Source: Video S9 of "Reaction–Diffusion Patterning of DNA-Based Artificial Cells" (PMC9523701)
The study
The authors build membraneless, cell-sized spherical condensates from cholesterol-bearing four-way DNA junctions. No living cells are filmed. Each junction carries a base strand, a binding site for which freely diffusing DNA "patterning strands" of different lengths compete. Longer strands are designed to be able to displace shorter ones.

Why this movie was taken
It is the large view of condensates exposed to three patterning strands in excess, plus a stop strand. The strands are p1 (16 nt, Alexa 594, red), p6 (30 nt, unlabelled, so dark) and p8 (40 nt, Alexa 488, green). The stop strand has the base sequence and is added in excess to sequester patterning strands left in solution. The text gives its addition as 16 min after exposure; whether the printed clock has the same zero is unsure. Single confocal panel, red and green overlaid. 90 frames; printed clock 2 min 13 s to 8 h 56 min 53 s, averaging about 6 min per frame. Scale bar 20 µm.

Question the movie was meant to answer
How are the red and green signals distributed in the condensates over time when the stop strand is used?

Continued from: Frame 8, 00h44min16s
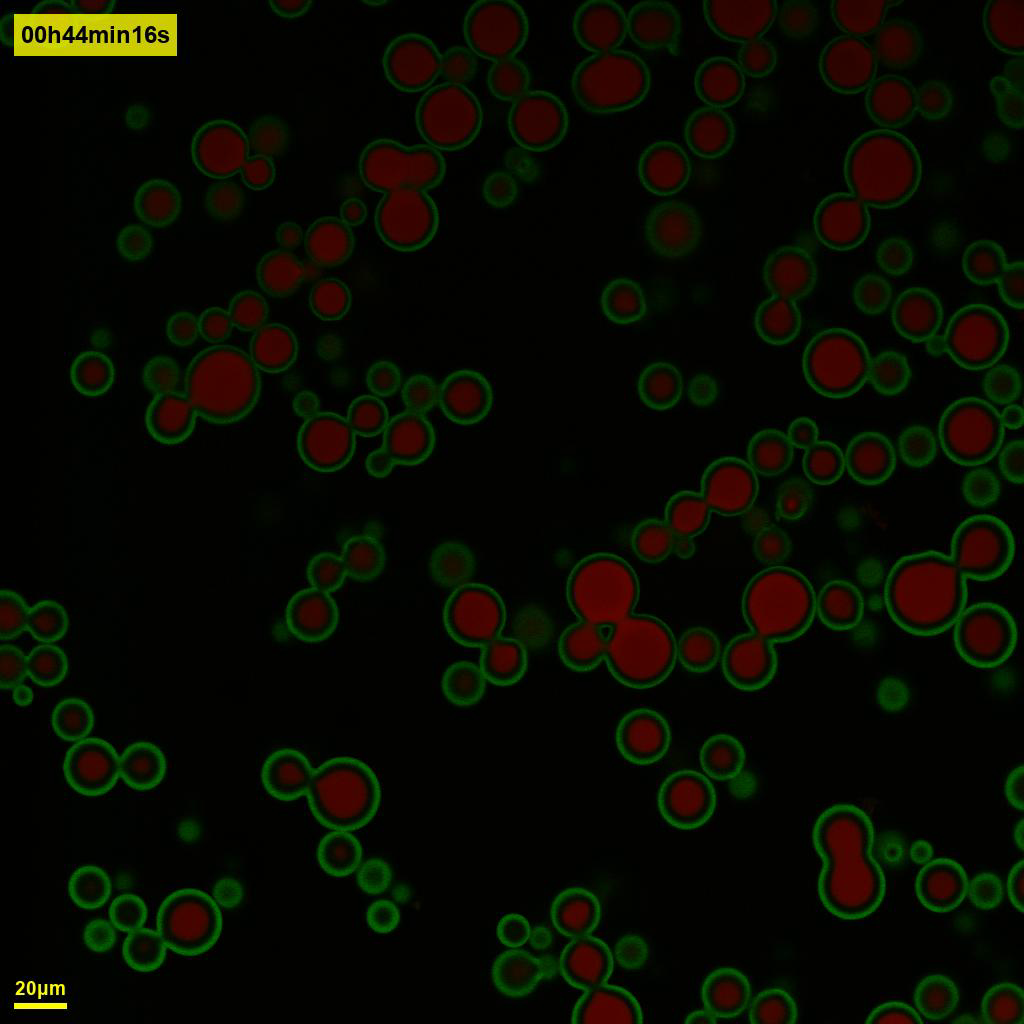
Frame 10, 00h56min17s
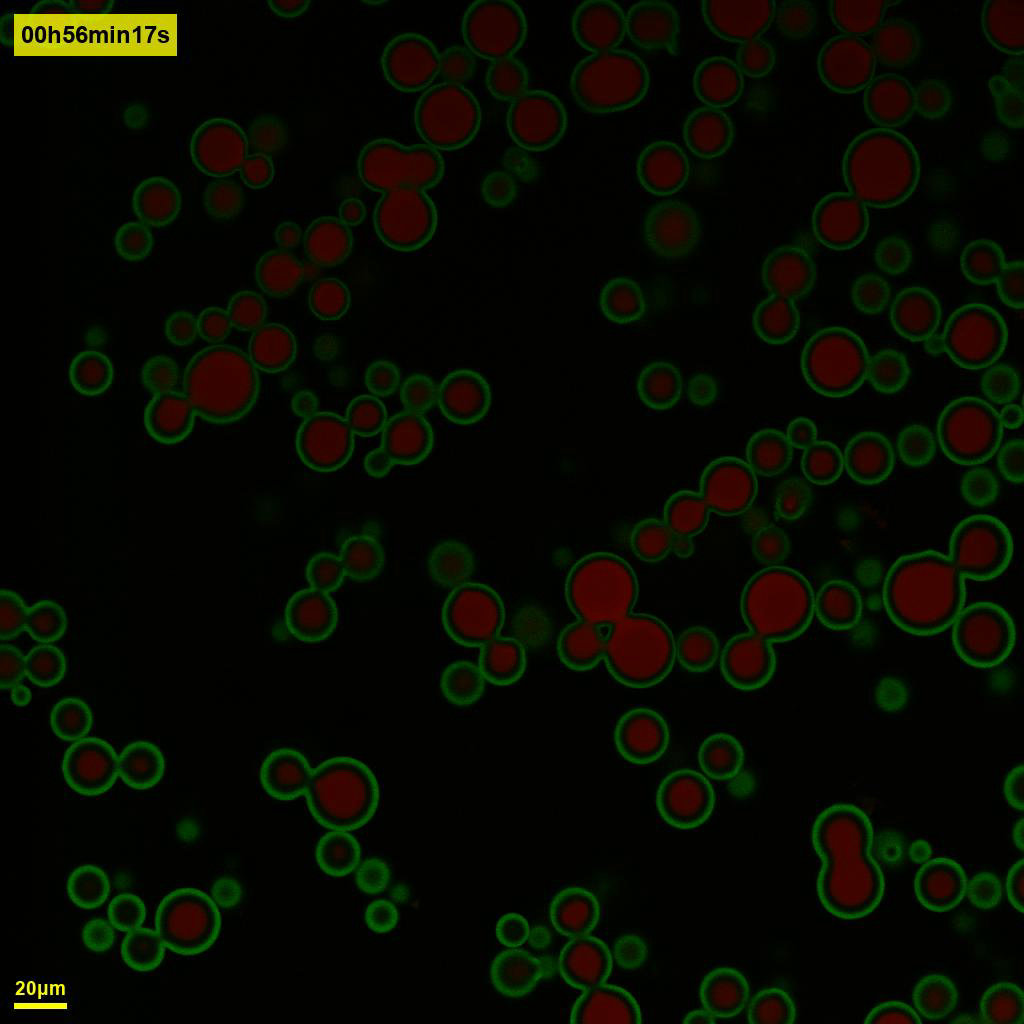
The three-zone pattern has now held for about 30 minutes, so the condensates appear trapped in an intermediate state rather than proceeding to full takeover by p8. The p1 cores, the presumed p6 zone and the p8 shells keep their boundaries at every condensate size, and small condensates with only a trace of p1 at the centre still retain it.

p1 has lost about 15% more signal in these 12 minutes, while p8 lost only a few percent. As the shortest strand, p1 should be the most likely to detach spontaneously, and any that escaped could be captured by the stop strand. Such loss would probably deplete small cores or core edges first, because released p1 can rebind on its way out of a large core. Instead, large and small cores fade by similar fractions with their edges in place, which fits bleaching better. Against that, a companion movie of condensates given p1 alone, imaged more than four times as often, shows no fading over 20 minutes once they are full, although there fresh p1 remained in solution and the light dose may have differed. The cause is therefore open.

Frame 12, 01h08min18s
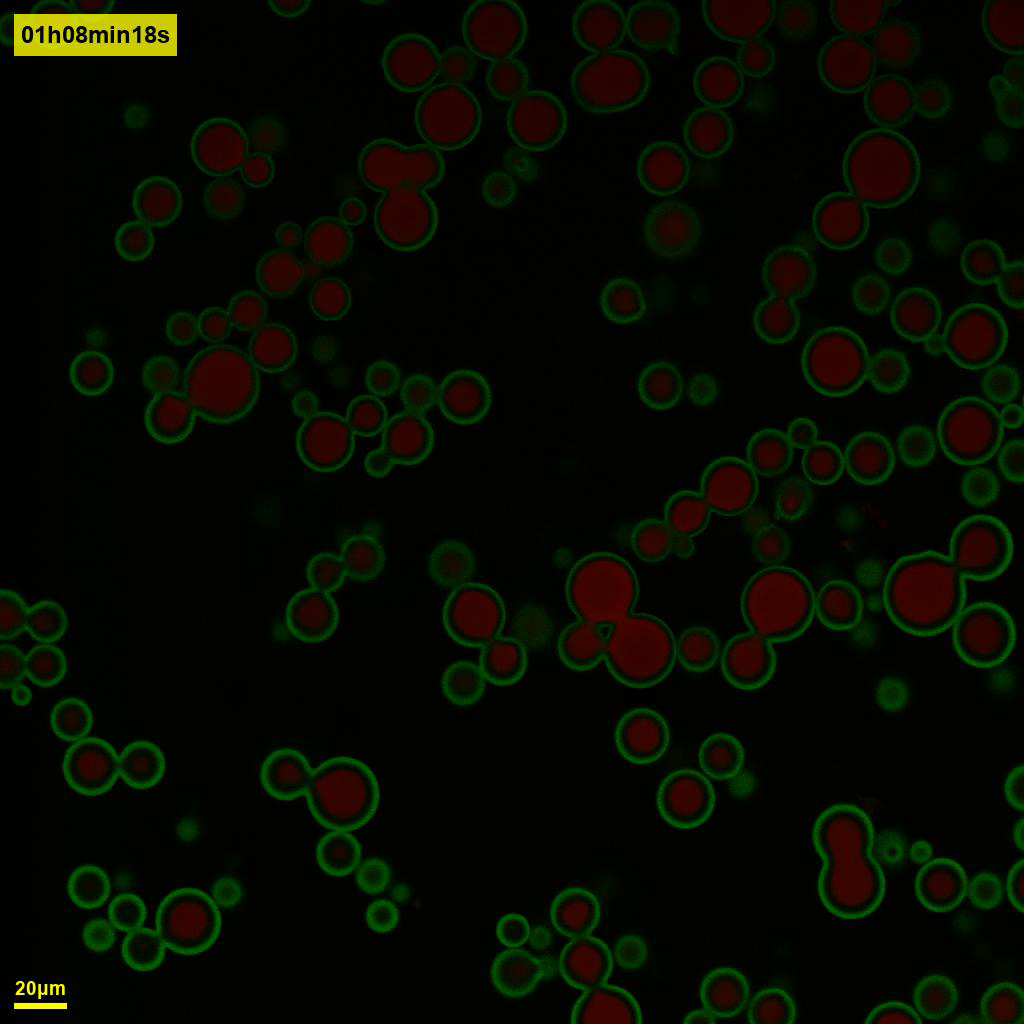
The condensates did not visibly rearrange their strands over these 12 minutes, so the three-zone pattern has now held for roughly 40 minutes. p1 cores, the presumed p6 zone and p8 shells keep their boundaries in large condensates, in small ones and along the necked doublet.

The differences between condensates are preserved too. Those in the crowded clusters still have thin, faint p8 shells around broad p1 cores, while those in sparser areas keep thicker, brighter shells and smaller cores: at a similar radius of about 11 µm, the p1 edge lies roughly 4 µm below the surface in the first and 5 µm in the second. If bound p8 were escaping and being recaptured elsewhere, or if fresh p8 remained in solution, the thin shells should be catching up. Each condensate therefore seems to have locked in whatever supply it had received before the stop strand took effect.

p1 has lost another 10% or so throughout its cores and p8 about 5%, with the edges in place, so displacement from the boundary is not the cause.

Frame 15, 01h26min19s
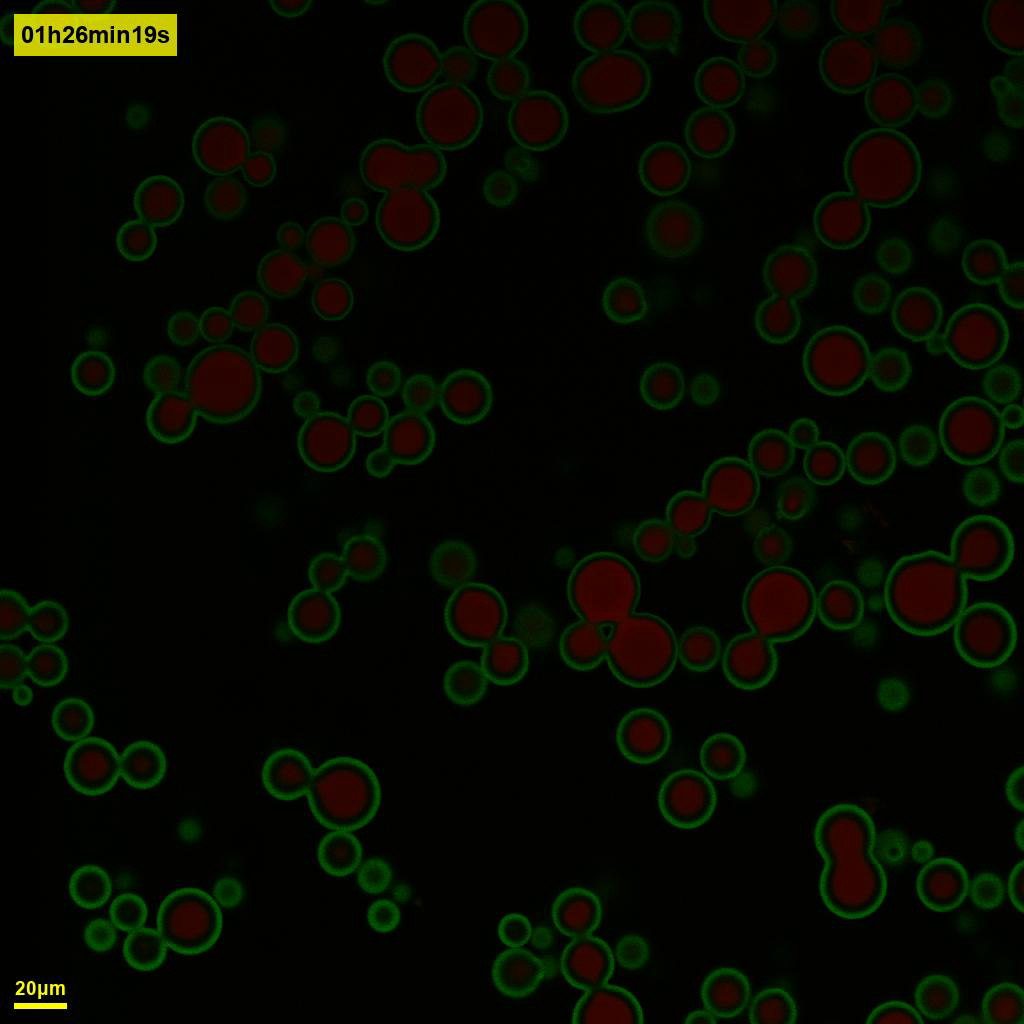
The strands remain locked in place, and the three-zone pattern has now held for nearly an hour. p1 cores, the presumed p6 zone and p8 shells keep their boundaries, even in small condensates with only a trace of p1.

Such persistence needs more than an end to strand supply: the junctions carrying the strands must also stay put. The necked doublet has not rounded up, and the joined condensates near the centre still enclose their small gap, so there is no sign of flow that would blur the zones. The cholesterol-linked network is probably close to solid on this timescale, although slow local exchange between junctions could go unseen.

p1 has lost about 12% more signal and the p8 shells about 7%, without thinning or retreating. Fading of both dyes in place fits bleaching or a detection change, but a slow loss of both strands through the porous network would look much the same if the junctions gave them up evenly.

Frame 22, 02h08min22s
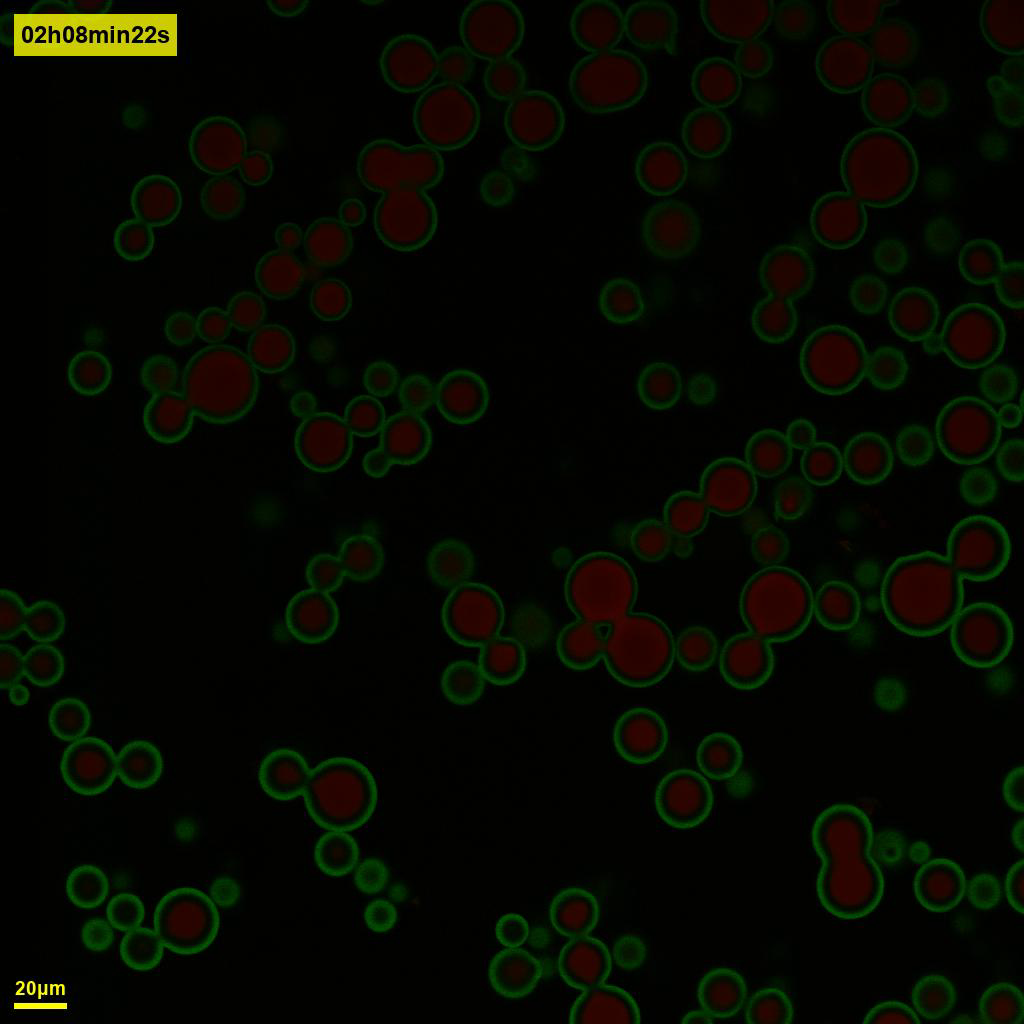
The strands stay locked in place for another 42 minutes, about twice the time p1 originally needed to fill the largest condensates. p1 cores, dark zones and p8 shells keep their boundaries at every size, and small condensates with a trace of p1 still hold it. Slow diffusion therefore cannot explain the arrest; the strands inside must be almost entirely bound, with few competitors left to restart displacement.

The dark zone also remains dark right beside p1-rich cores. Had its sites been empty, any p1 or p8 that came loose should have been captured there, blurring both edges. That they stay distinct modestly supports p6 occupying the zone, although if the neighbours rarely detach, this test is weak.

p1 lost about 10% and p8 nearly as much, with no retreat of the edges. This loss took 42 minutes, whereas p1 was losing that much every six to twelve minutes earlier, although the imaging rhythm has not changed. Steady bleaching of one uniform dye population should not slow like this, so part of the early fading may have come from a loosely held fraction of strands, or from a drift in detection that has since settled. The necked doublet still has not rounded up.

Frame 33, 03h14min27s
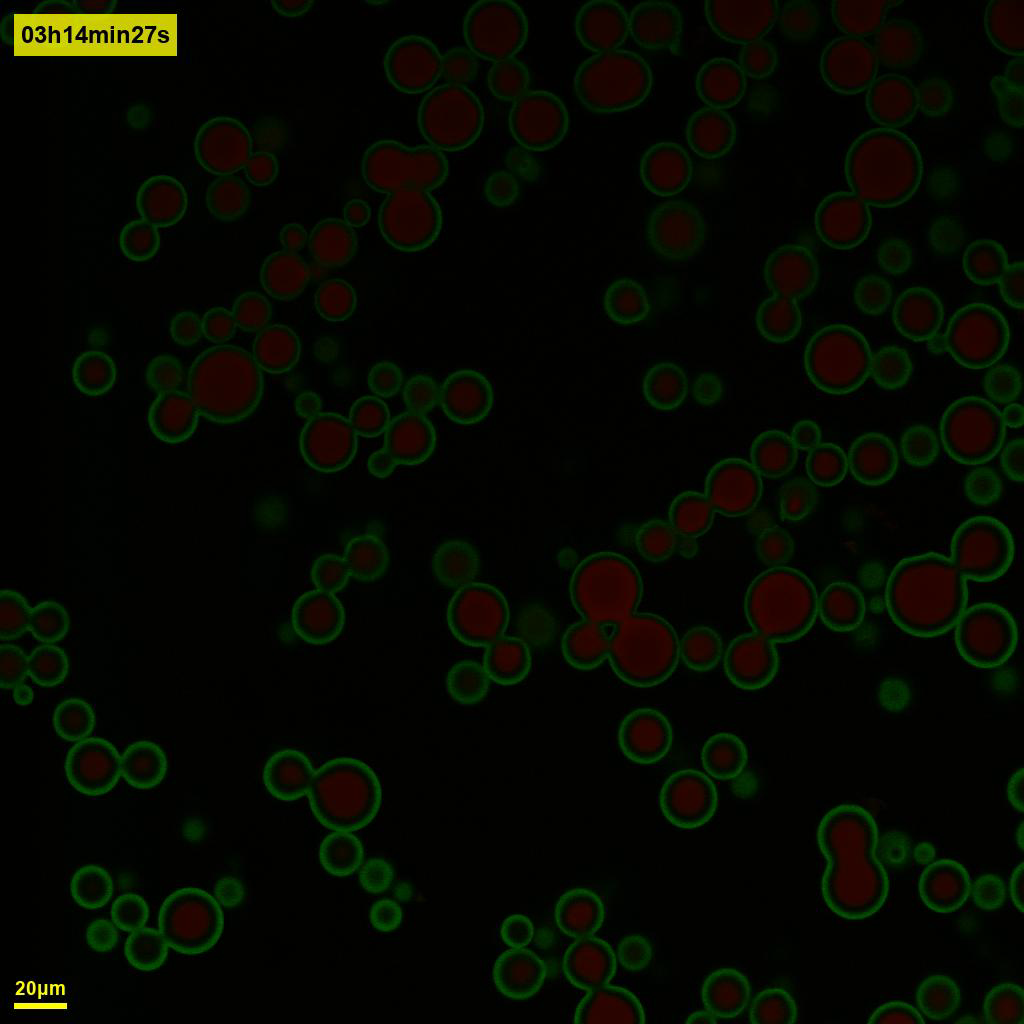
The condensates held the three-zone pattern for another 66 minutes, so the trapped state has now lasted more than two and a half hours, far longer than the roughly 20 minutes in which it formed. p1 cores, the presumed p6 zones and p8 shells keep their boundaries in large condensates, and small ones still hold their traces of p1. Any p6 or p8 working loose inside should be able to displace p1 at the core edge, so the steady edges suggest that release of the longer strands is very rare, or that what escapes is captured by the stop strand.

The necked doublet and the small gap between the joined condensates also persist, as expected if the cholesterol-linked network hardly flows.

p1 dimmed by only 5 to 10% and p8 by 6% at most over the whole hour, without retreating. The fading of both continues to slow at the same imaging rhythm, which argues against steady bleaching as the only cause.

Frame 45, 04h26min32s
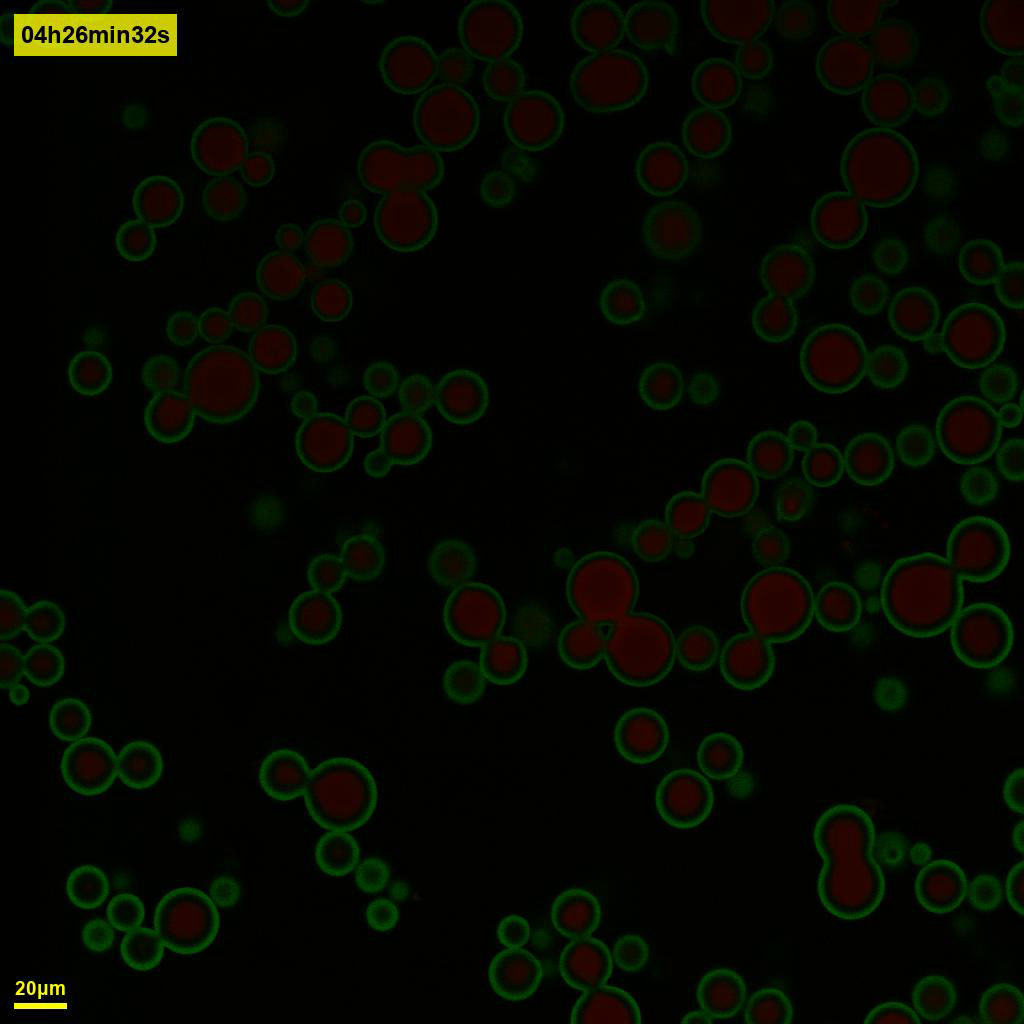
The condensates did not visibly change over these 72 minutes, so the three-zone pattern has now been trapped for nearly four hours. p1 cores, presumed p6 zones and p8 shells keep their boundaries at every size, and small condensates still hold their traces of p1.

Joined condensates keep a record of how the strands entered. Where two of them touch, the p1 cores taper toward the contact and the p8 shell is thin or missing there, probably because the neighbour shielded that surface from solution. These tapered cores have not rounded off, although p8 and p6 are bound only micrometres away. Bound strands therefore seem hardly to hop sideways between junctions, and the network hardly to flow; the necks and the small enclosed gap also persist.

Any further dimming of p1 or p8 is slight and happens in place, so it still cannot distinguish bleaching from slow, uniform strand loss.

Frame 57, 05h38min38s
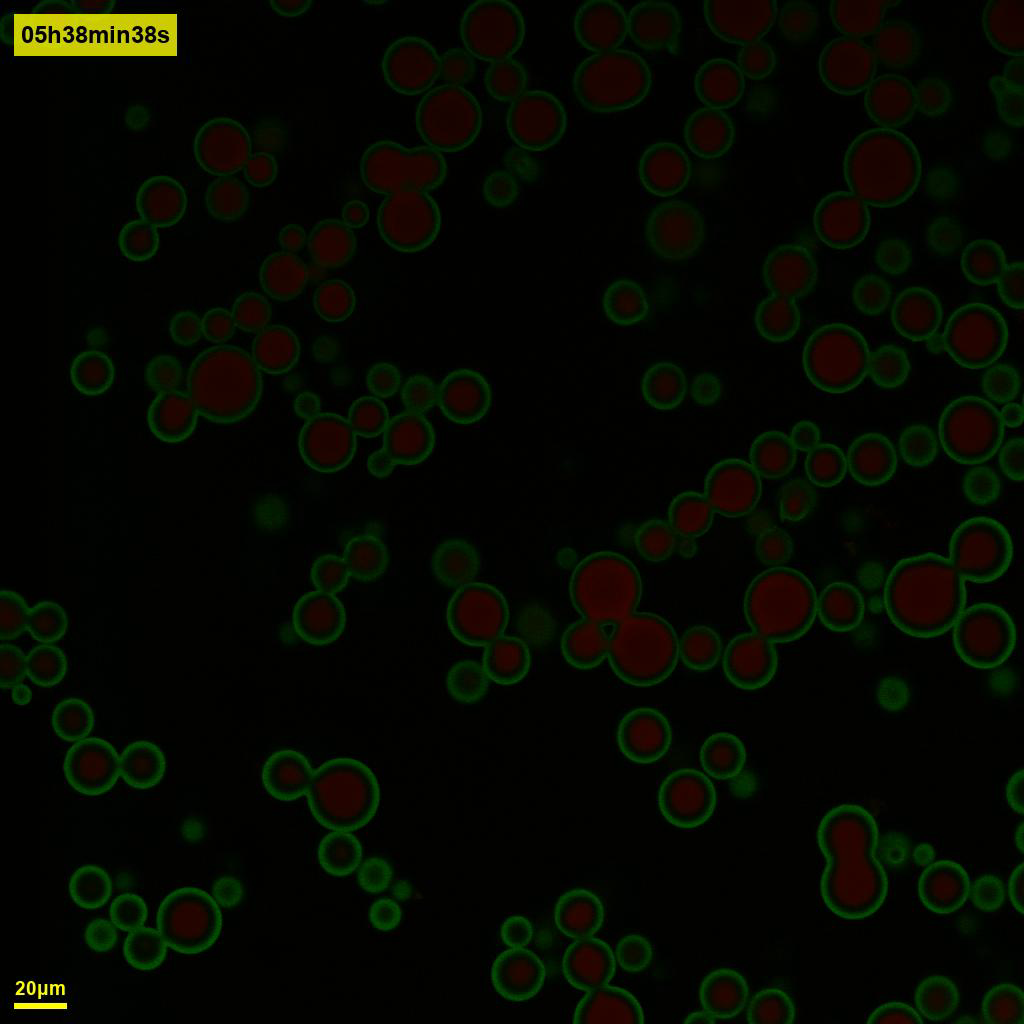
The condensates again show no visible change over these 72 minutes, so the three-zone pattern has stayed trapped for about five hours. p1 cores, presumed p6 zones and p8 shells keep their boundaries at every size, and small condensates still hold their traces of p1.

Strand design probably explains why excess stop strand preserves the pattern without dismantling it. A site held by short p1 still exposes unpaired base sequence, a foothold from which a longer strand could displace it, so the cores survive only because free p6 and p8 are scarce. A patterning strand bound along its whole length offers the stop strand no such foothold, so removing it would require spontaneous detachment or fraying. The intact p8 shells, which face the stop strand directly, fit this.

The necks, tapered contacts and small enclosed gap also persist, so the network still shows no detectable flow.

